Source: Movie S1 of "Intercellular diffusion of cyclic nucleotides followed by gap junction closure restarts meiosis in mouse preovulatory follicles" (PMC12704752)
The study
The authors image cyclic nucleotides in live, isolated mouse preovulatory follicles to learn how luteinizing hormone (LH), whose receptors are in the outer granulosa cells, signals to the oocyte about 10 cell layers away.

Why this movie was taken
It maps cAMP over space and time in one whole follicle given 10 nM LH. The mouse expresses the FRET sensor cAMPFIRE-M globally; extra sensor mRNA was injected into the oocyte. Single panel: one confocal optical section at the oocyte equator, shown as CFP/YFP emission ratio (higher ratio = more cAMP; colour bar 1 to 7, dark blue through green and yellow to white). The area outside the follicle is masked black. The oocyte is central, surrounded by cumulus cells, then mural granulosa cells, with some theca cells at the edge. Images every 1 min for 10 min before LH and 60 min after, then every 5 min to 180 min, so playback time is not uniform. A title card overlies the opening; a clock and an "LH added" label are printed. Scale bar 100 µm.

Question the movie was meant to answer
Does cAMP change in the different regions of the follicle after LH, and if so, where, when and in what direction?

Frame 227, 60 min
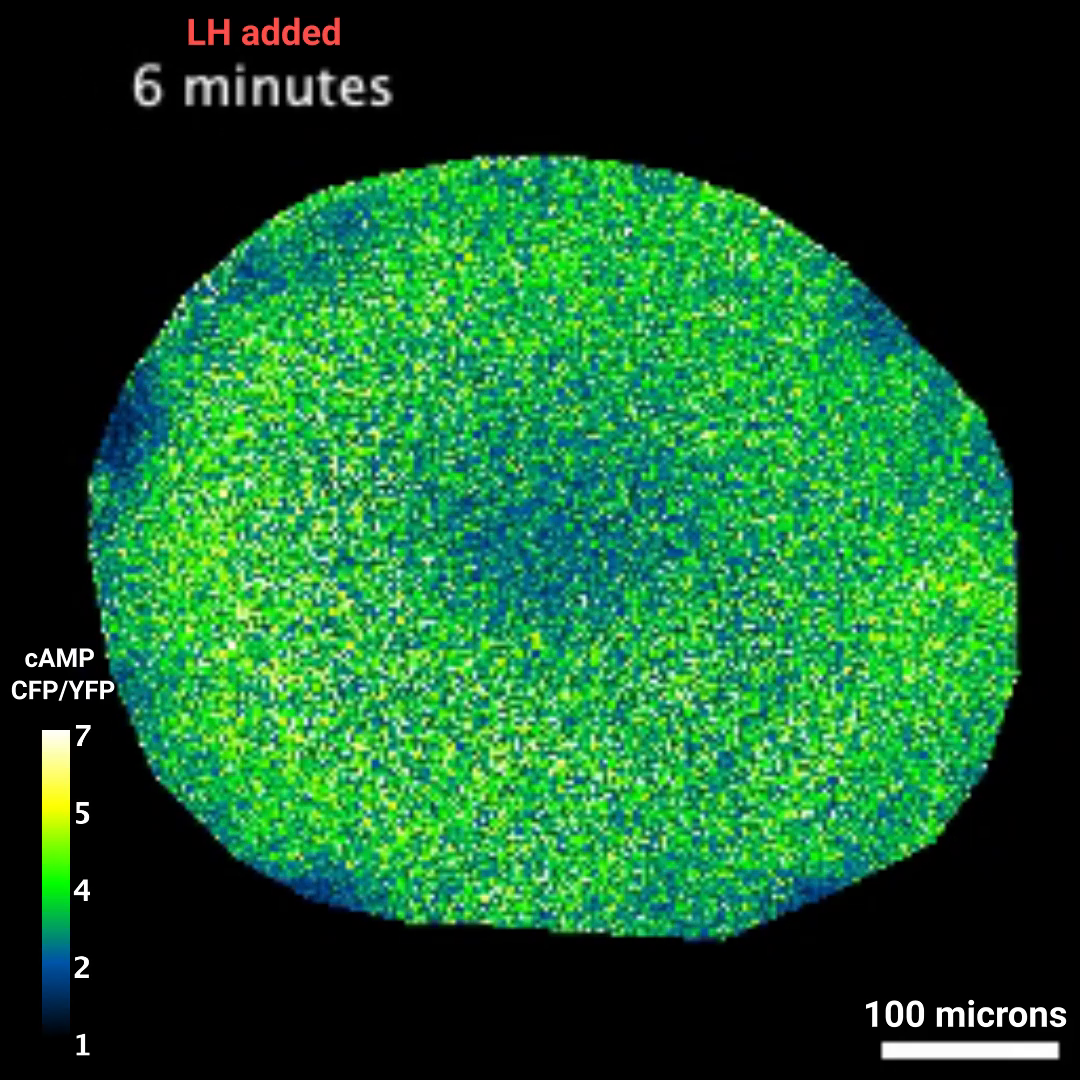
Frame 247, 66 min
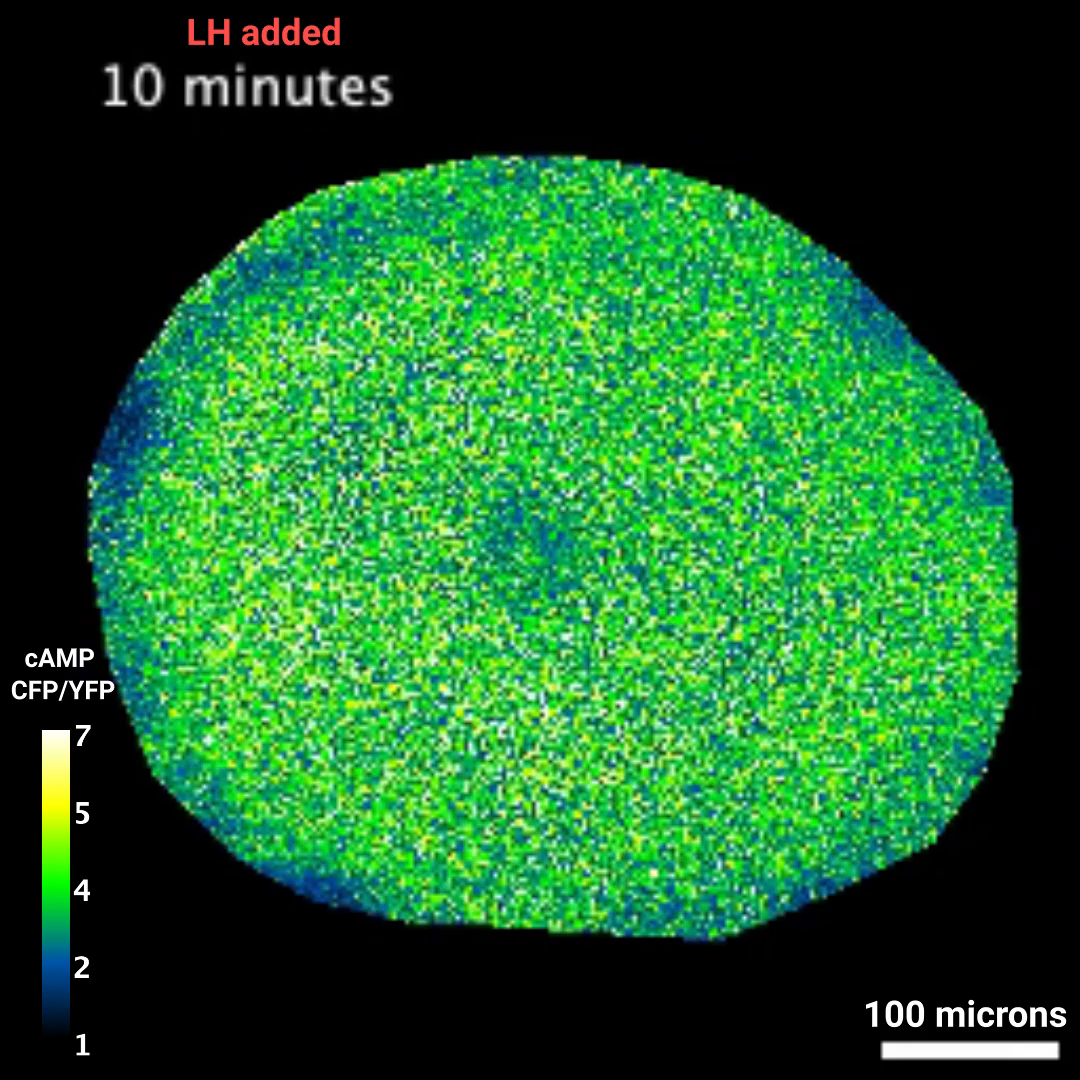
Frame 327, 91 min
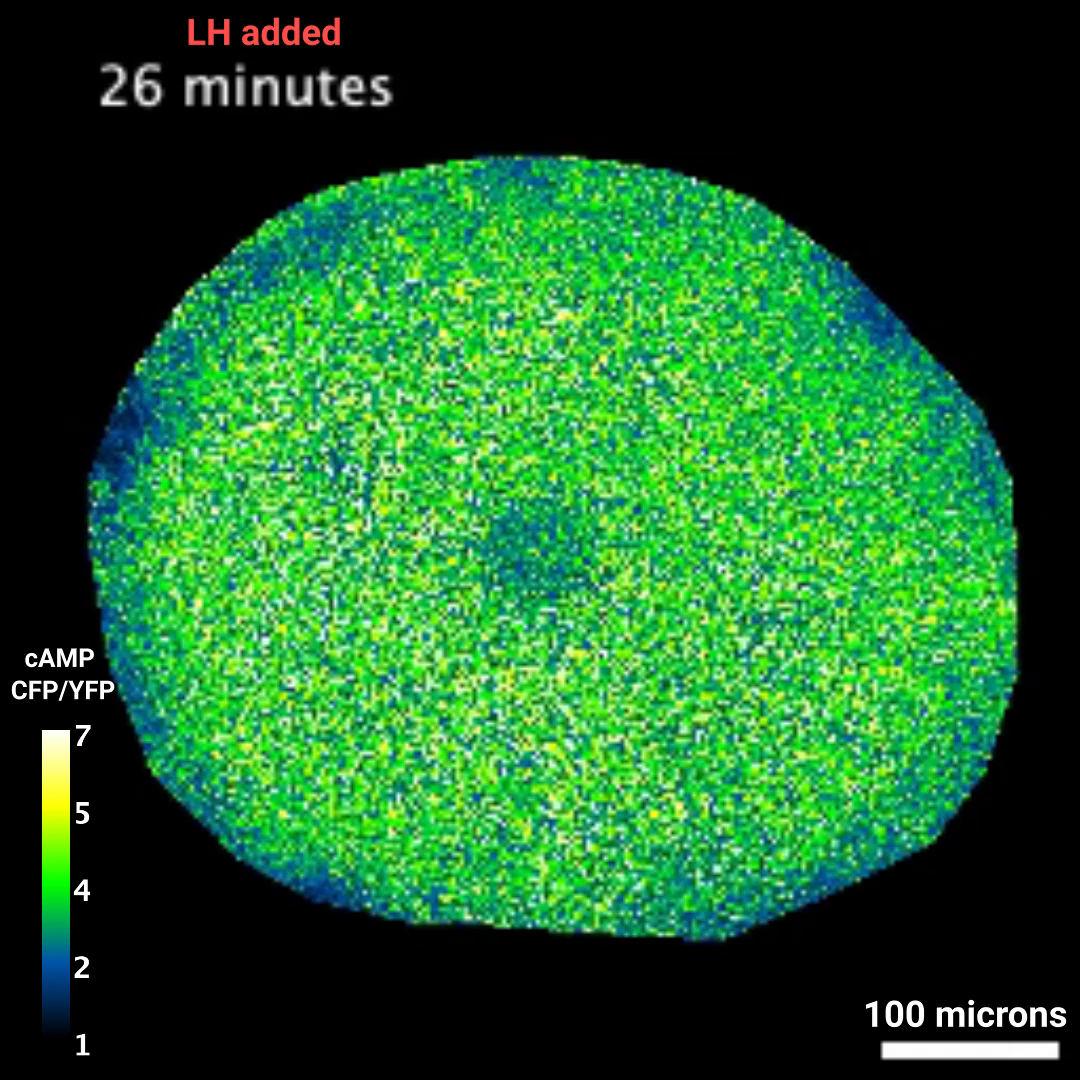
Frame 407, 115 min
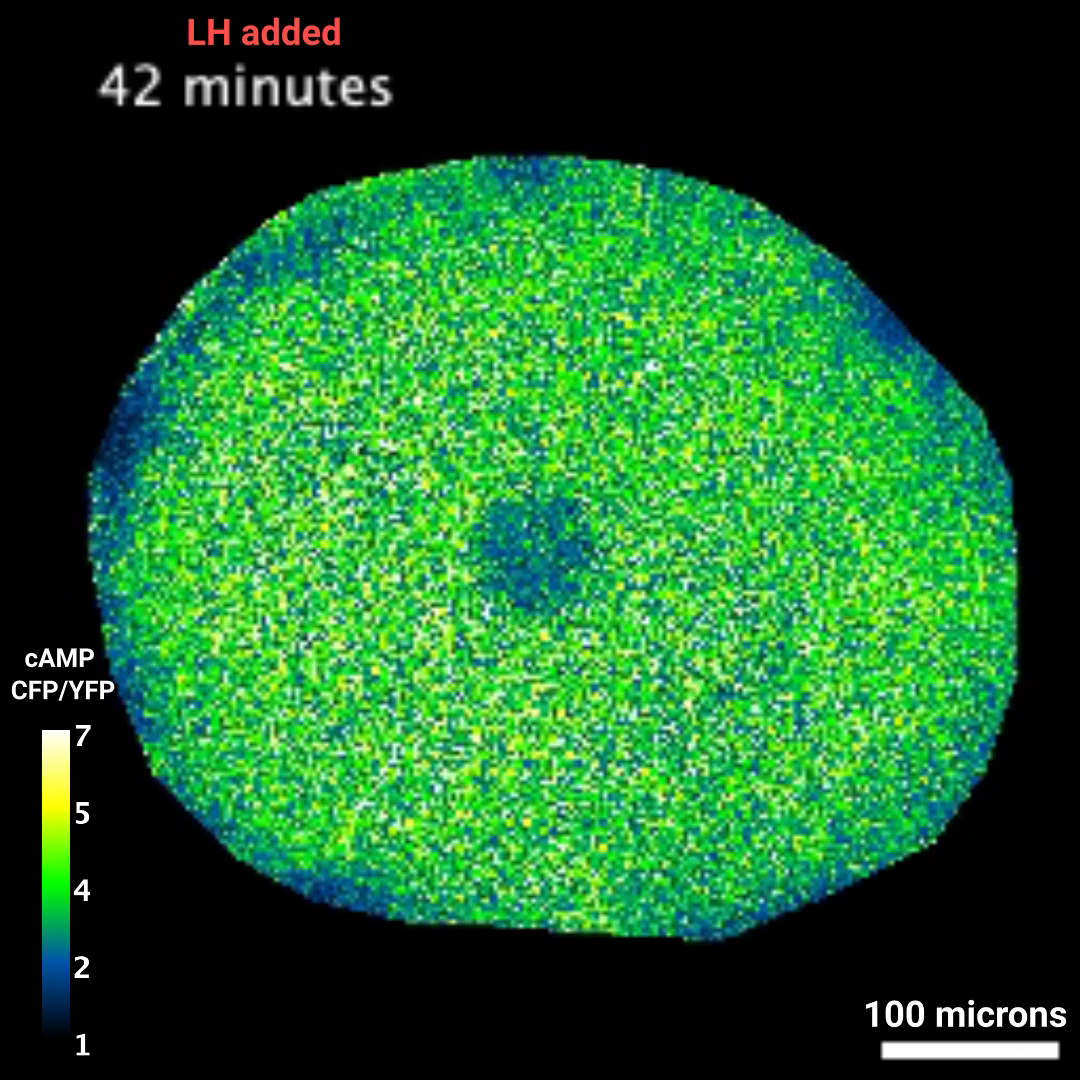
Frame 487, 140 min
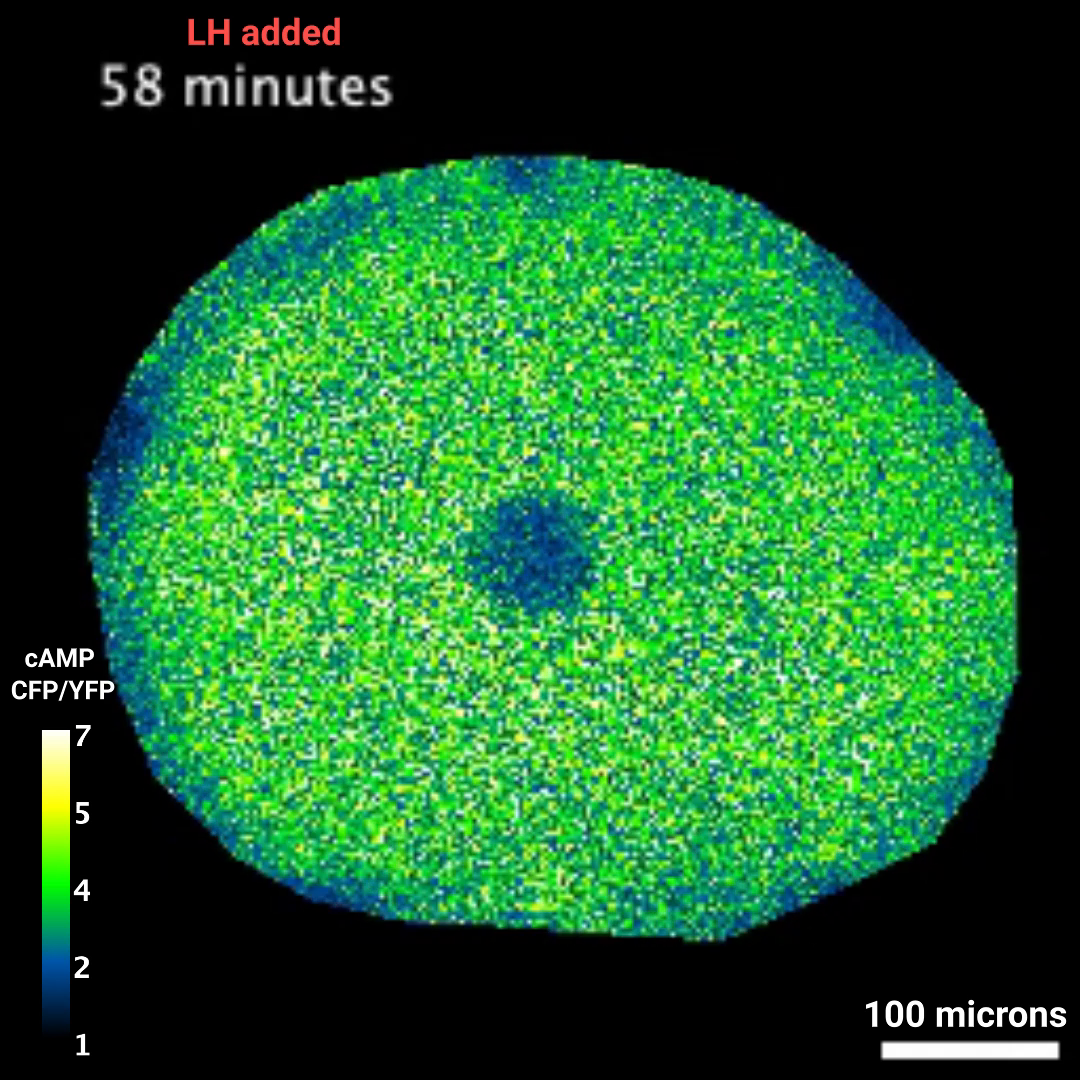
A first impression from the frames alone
The oocyte's cAMP goes up before it goes down, and ends below its starting level. Seen: the oocyte ratio rises from about 2.5 to a plateau near 3.4 at 12 to 20 min after LH. It falls from about 21 min, crosses baseline near 55 min and holds near 2.0 late. The cumulus stays near 3.9 to 4 through the whole fall up to 60 min, so stray cumulus light cannot produce the decline. Established: oocyte cAMP holds meiotic arrest, and a fall is the permissive signal. It is therefore surprising that LH first pushes the oocyte toward the inhibitory state. Inference: granulosa cAMP reaches the oocyte before PDE3A is released or entry is restricted. The early rise could act as a built-in delay on meiotic resumption.

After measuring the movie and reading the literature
Egg's cAMP rises briefly, then falls below baseline
In this one mouse follicle, after the ovulation hormone LH is added, the egg's level of the meiosis-blocking messenger cAMP rises for about 20 minutes and then falls below where it began, a result the paper itself plots for 30 follicles and discusses.

The oocyte of a preovulatory follicle is held in meiotic arrest by cAMP, so a hormone that restarts meiosis might be expected simply to lower it. In this one follicle the oocyte does something less direct, and the first reader described it correctly.

Decoding the colour bar gave an oocyte ratio of 2.33 before LH, flat until about 4 min, 3.23 at 12-20 min, a decline from about 21 min, baseline again at about 51-54 min and 1.77 at 150-180 min. Every point at 8-20 min (13 of 13) lies above the whole baseline and every point after 60 min (25 of 25) below it. The wave enters from outside: mural cells, then cumulus, then oocyte. From 21 to 60 min the cumulus stays near 3.9 while the oocyte falls.

The obvious worry is cumulus light spilling into the oocyte region. Between 60 and 180 min the cumulus swings by 1.5-1.8 ratio units. The oocyte's outer rim follows (slope 0.22), so the test can detect spill. The inner disc hardly does (0.03 +/- 0.03), although the late window alone gives about 0.1. The early rise would need 0.51. Some spill is therefore likely, but not as the main cause, assuming the spill fraction is constant.

The source paper reports all of this: in the abstract, in Fig. 2 as a 30-follicle mean and as this very oocyte's trace, in Fig. S3B with its cumulus, and in the Fig. 5 model. Carbenoxolone nearly abolishes the oocyte rise. Delaying the cGMP fall, or AG1478, enlarges and prolongs it. The reader's mechanism is essentially the authors' model, with one correction: oocyte cGMP is already falling by about 10 min, so PDE3A release overlaps the rise. No vehicle or cAMP-insensitive sensor control was found, and rise size varies widely between oocytes.

The last step, a built-in delay, is untested. AG1478 lengthens both the elevation and the time to nuclear envelope breakdown, but nothing removes the early rise alone. Here the rise is over by about 54 min and breakdown comes at about 130 min, so any delay is not simple. The authors propose PDE3A priming or cytoplasmic maturation instead. A gap-junction-dependent oocyte cAMP surge described as an inhibitory phase was already published for FSH-treated mouse complexes (PMC3441574).

Verdict: a real signal, correctly seen and mostly correctly explained, but a central result of the paper. Only an untested functional speculation is left.

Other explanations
1. Cumulus light leaking into the oocyte region produces the rise. For: the rim follows the cumulus (0.22), and in the 95-180 min window the disc does weakly (0.09-0.11). Against: 0.51 would be needed; the core carries nearly the same rise (0.87) as the disc (0.89); the oocyte falls under constant cumulus. Limits: the leak fraction is assumed constant in time, and the rim may include real cumulus cells or small shifts. Carbenoxolone is a weaker control because it also reduces the cumulus rise. As main cause about 3%; as a minor contributor, likely.
2. Medium exchange, focus, bleaching or pH. For: the cGMP sensor traces show a small upward blip in the first minutes after perfusion, and Fig. 2A shows a slight one in oocyte cAMP, so exchange can disturb the ratio. Against: here the oocyte is flat to 4 min, then rises for many minutes; carbenoxolone removes the rise with LH still perfused. About 3%.
3. Display, noise or saturation. Mean and median agree; saturated pixels are at most 6.2% in the oocyte. Under 1%.
4. LH acts by another route and the oocyte makes the extra cAMP. Against: carbenoxolone, and timing like tracer diffusion. Not wholly excluded. About 3%.

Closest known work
PMC12704752 (source; opened): same follicle, same rise and fall, plotted and discussed with gap-junction, cGMP and EGF-receptor tests. Differs only in suggesting PDE3A priming rather than delay.
PMC3441574 (passages opened), the nearest other paper: mouse cumulus-oocyte complexes given FSH show a transient, gap-junction-dependent cAMP surge in cumulus and oocyte by radioimmunoassay at about 30 min, described as creating an inhibitory phase before meiosis resumes. Differs: isolated complexes, FSH, hypoxanthine arrest, hours-long time scale.
The rabbit radioimmunoassay (source's ref. 47) is known only through the source; not opened. PMC2680110 could not be opened. PMC13627737 (passages opened): nothing relevant in what was returned.
What is left as new: nothing in the observation or mechanism; only the untested idea that LH's early oocyte rise acts as a delay.

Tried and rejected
First decoding script returned no output; redone. Frames before 150 excluded because titles and labels cover the oocyte. Stray light tested by regression and repeated over 4 windows, 3 time trends and 2 cumulus rings, plus first differences (disc 0.040, core 0.003, rim 0.207). My first bound of 0.08 on the spill slope was too tight; the late window gives up to 0.11. Noise bias checked with medians. Vehicle or cAMP-insensitive control looked for and not found. Searches returned no earlier live record of this LH response in the oocyte; they cover only open titles and abstracts.

